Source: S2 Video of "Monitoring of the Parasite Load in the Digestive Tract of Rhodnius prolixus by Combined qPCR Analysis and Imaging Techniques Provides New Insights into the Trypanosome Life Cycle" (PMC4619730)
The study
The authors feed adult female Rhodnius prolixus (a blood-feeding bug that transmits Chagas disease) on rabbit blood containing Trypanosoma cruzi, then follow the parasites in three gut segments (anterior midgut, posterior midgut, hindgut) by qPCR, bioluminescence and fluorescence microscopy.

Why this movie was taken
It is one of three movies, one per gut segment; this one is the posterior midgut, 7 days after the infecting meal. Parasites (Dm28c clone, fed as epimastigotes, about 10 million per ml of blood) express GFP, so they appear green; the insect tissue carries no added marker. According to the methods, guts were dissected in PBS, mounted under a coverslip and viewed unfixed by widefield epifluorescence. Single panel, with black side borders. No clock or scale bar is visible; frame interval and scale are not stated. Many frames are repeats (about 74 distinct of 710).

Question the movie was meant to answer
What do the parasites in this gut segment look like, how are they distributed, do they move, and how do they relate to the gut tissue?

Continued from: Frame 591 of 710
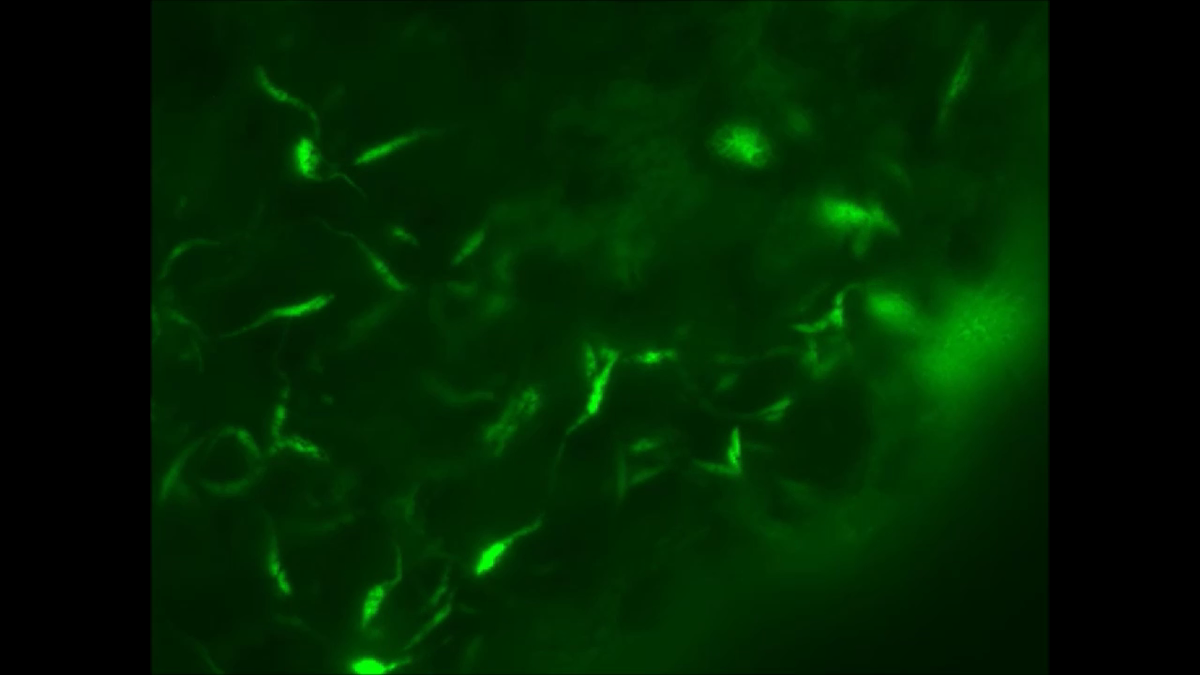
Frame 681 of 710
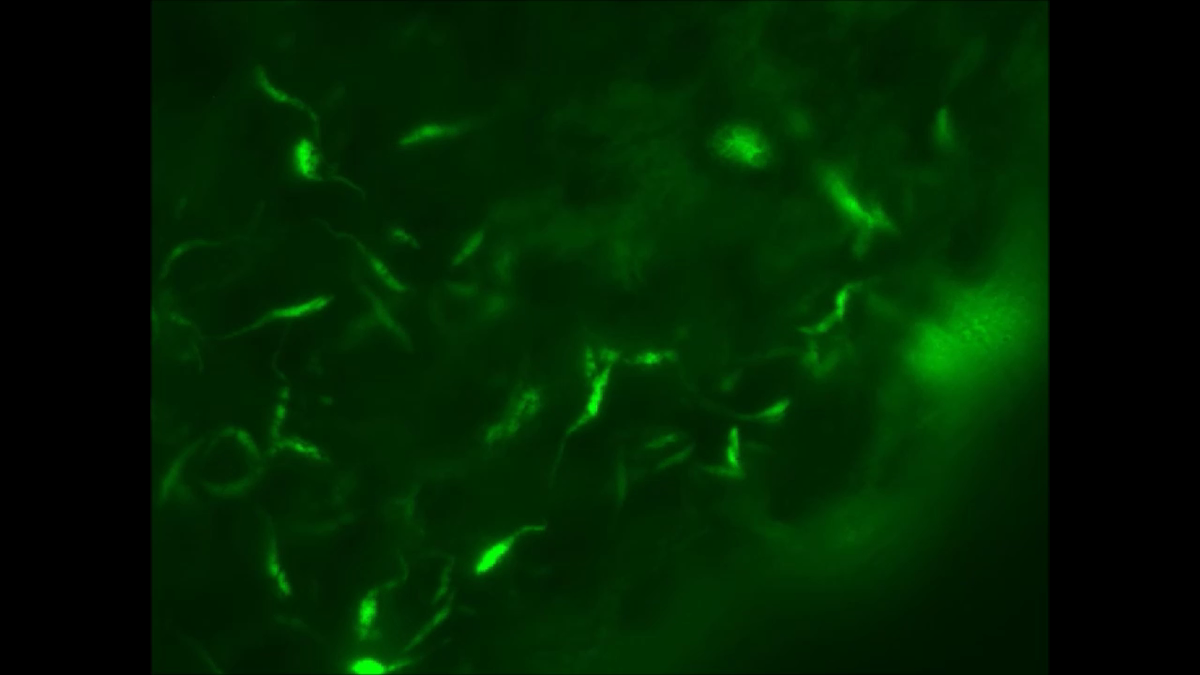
The brightest parasite advances to the edge of the glow and is lost as a separate cell, its blurred body stretching toward the glow as it fades. The glow brightens at its own centre while that parasite is still apart from it, narrows abruptly, then spreads and dims. It gains far more light than the fading parasite loses, so another out-of-focus source, probably other parasites or tissue shifting in depth, must supply much of it. A comet-like trail briefly joins the glow to the small parasite's process, but whether the brightest parasite goes deeper or enters the glow cannot be told. Fine texture returns as the glow spreads, so it is more probably defocused light than packed parasites. Wall binding remains unproven.

Farther from the tissue, the mid-field swimmer, now dim and clear of its granular neighbour, continues away from the glow and slows beside a stationary parasite. It is probably still the cell that left the tissue-side cluster, lingering at some neighbours without staying bound. The established swimmer also advances slowly, tapered end leading. In the blurred group, one arm fades and returns at a new angle, as a cell swinging through depth would. Two bright parasites near the lower edge bend their thin ends while their bodies stay put, so motile and stationary cells still coexist.

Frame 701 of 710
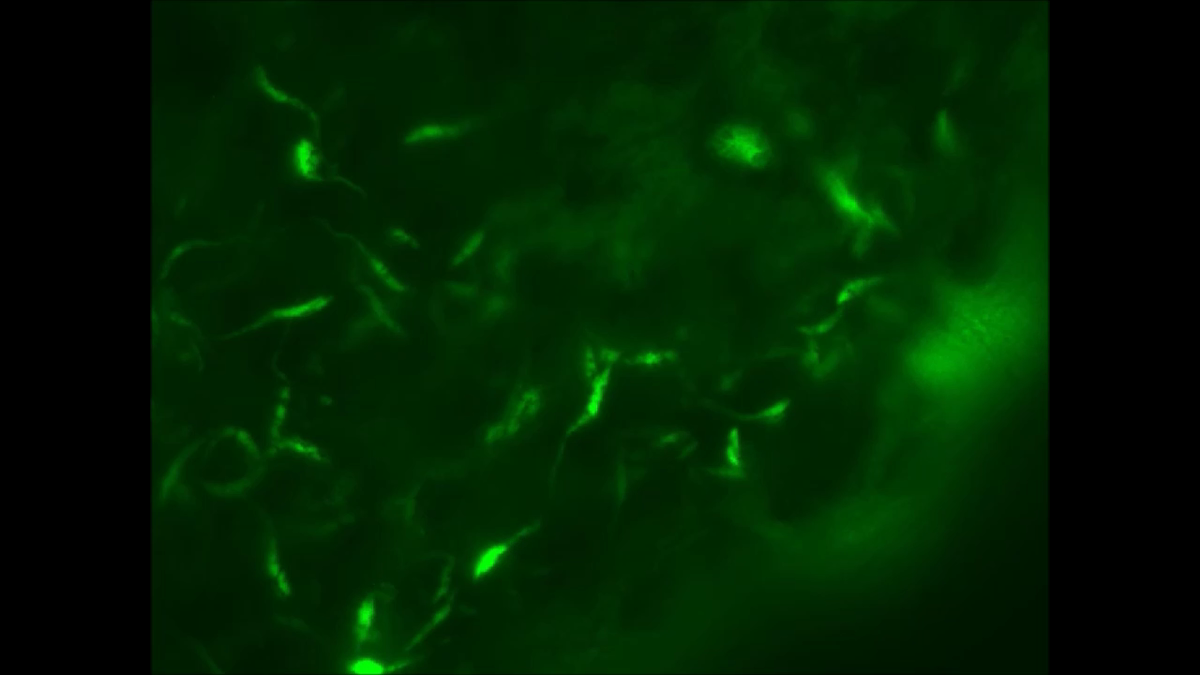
Parasites beside the tissue are still moving independently as the movie closes. The small parasite whose thin process had met the brightest one now slides along the line of that process toward the glow, thin end first, and draws away from the slender body below it. Process and body now read as one tapered cell, so the process was probably its own flagellar end, and the pair's angled outline came from overlapping cells rather than division. This is another case of a cell advancing with its thin end in front.

Near the lower edge, one bright parasite straightens its hooked thin end while another's thin end curls back. Their bodies barely move, as expected if the flagella beat while the cells are held or pressed. Farther away, the established swimmer creeps on, tapered end leading, and a slender cell at mid-field shortens and fades, probably by tilting.

The brightest parasite does not come back into focus, and the glow stays broad. Overall, this segment holds live swimmers among many stationary cells a week after feeding, but whether any are bound to the wall remains unresolved.

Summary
Seven days after feeding, the posterior midgut holds dozens of GFP-expressing *T. cruzi*, mostly slender, tapered and epimastigote-like. It is known from other work as a site where epimastigotes divide and adhere to perimicrovillar membranes (PMC3828161), but I saw no convincing division here. Forked and zigzag shapes mostly resolved into overlapping cells.

The parasites swim independently while many neighbours hold position (frames 1–141), so flagella rather than fluid flow drive them. One swimmer emerges from blur by 141, reaches a stationary striped cell by 201, crosses it without stopping (201–301) and clears it by 361. It is fastest as it starts to cross (201–241), then falls to less than half that pace and stays slow afterwards. The same cell passes the compact bright cell (451–591) and is still advancing at 701, always tapered end first, probably pulled by its flagellum. It covers about three of its own lengths, thin end included.

A second swimmer leaves the tissue-side cluster (61–91), stalls beside the hooked parasite (141–201), crosses it and then a granular neighbour (201–361), lingers, and later slows near another stationary cell (681). It is probably one cell throughout.

Beside the glowing tissue, the brightest parasite flexes, curls and steers (361–451), turns back (531), then blurs and is lost at the edge of the glow (591–681). About four in five of the bodies away from the tissue stay put to the end.

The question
Partly answered. The parasites look slender, often curved, with thin ends and GFP-poor gaps (1, 201, 701). They are scattered singly or in loose groups, with no continuous carpet in focus. Motility is clear: compare the tapered-end-first swimmer at 201, 361, 531 and 701, and the brightest parasite at 361 and 531. Absolute speed cannot be given without scale or timing.

The relation to gut tissue is unresolved. Parasites lie beside the glow and reach its edge (591–681), but the wall itself is not sharply seen, and the glow probably mixes tissue with out-of-focus parasites. It brightens at its own centre before the brightest parasite reaches it, so that parasite is not the only source. Stationary cells could be attached, trapped, pressed or inactive. Dissection may also have displaced them.

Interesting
First, some parasites swing their thin ends while their bodies stay put (361, 681–701). Two parasites in the companion anterior-midgut movie do the same, so this is not particular to the posterior wall. They could be held by gut membranes, viscous contents or the coverslip. I am confident of the motion, not the cause. Gentle flow, a deeper chamber and a perimicrovillar membrane label would help separate these.

Second, many bodies are striped or beaded, and some stay so throughout. In several, the gaps lie toward the blunt end, opposite the thin one. Reservosomes, the storage organelles of epimastigotes, sit at the posterior end (PMC3920967), so they are good candidates; vacuoles in stressed cells are the alternative. I am moderately sure the gaps are real and unsure of their identity. A reservosome marker such as cruzipain and a viability dye would test this.

Third, a rounded patch apart from the main tissue glow shifts only slightly and keeps sharpening from 1 to 701 into a clump of short strands. It does not dim, while stationary parasites lose about a quarter of their signal, as bleaching or focus change would cause. It could be a parasite cluster turning or rising into focus, a rounded form or autofluorescent gut material; confidence is low. Confocal stacks with nuclear and kinetoplast staining, compared with uninfected guts, would distinguish them.

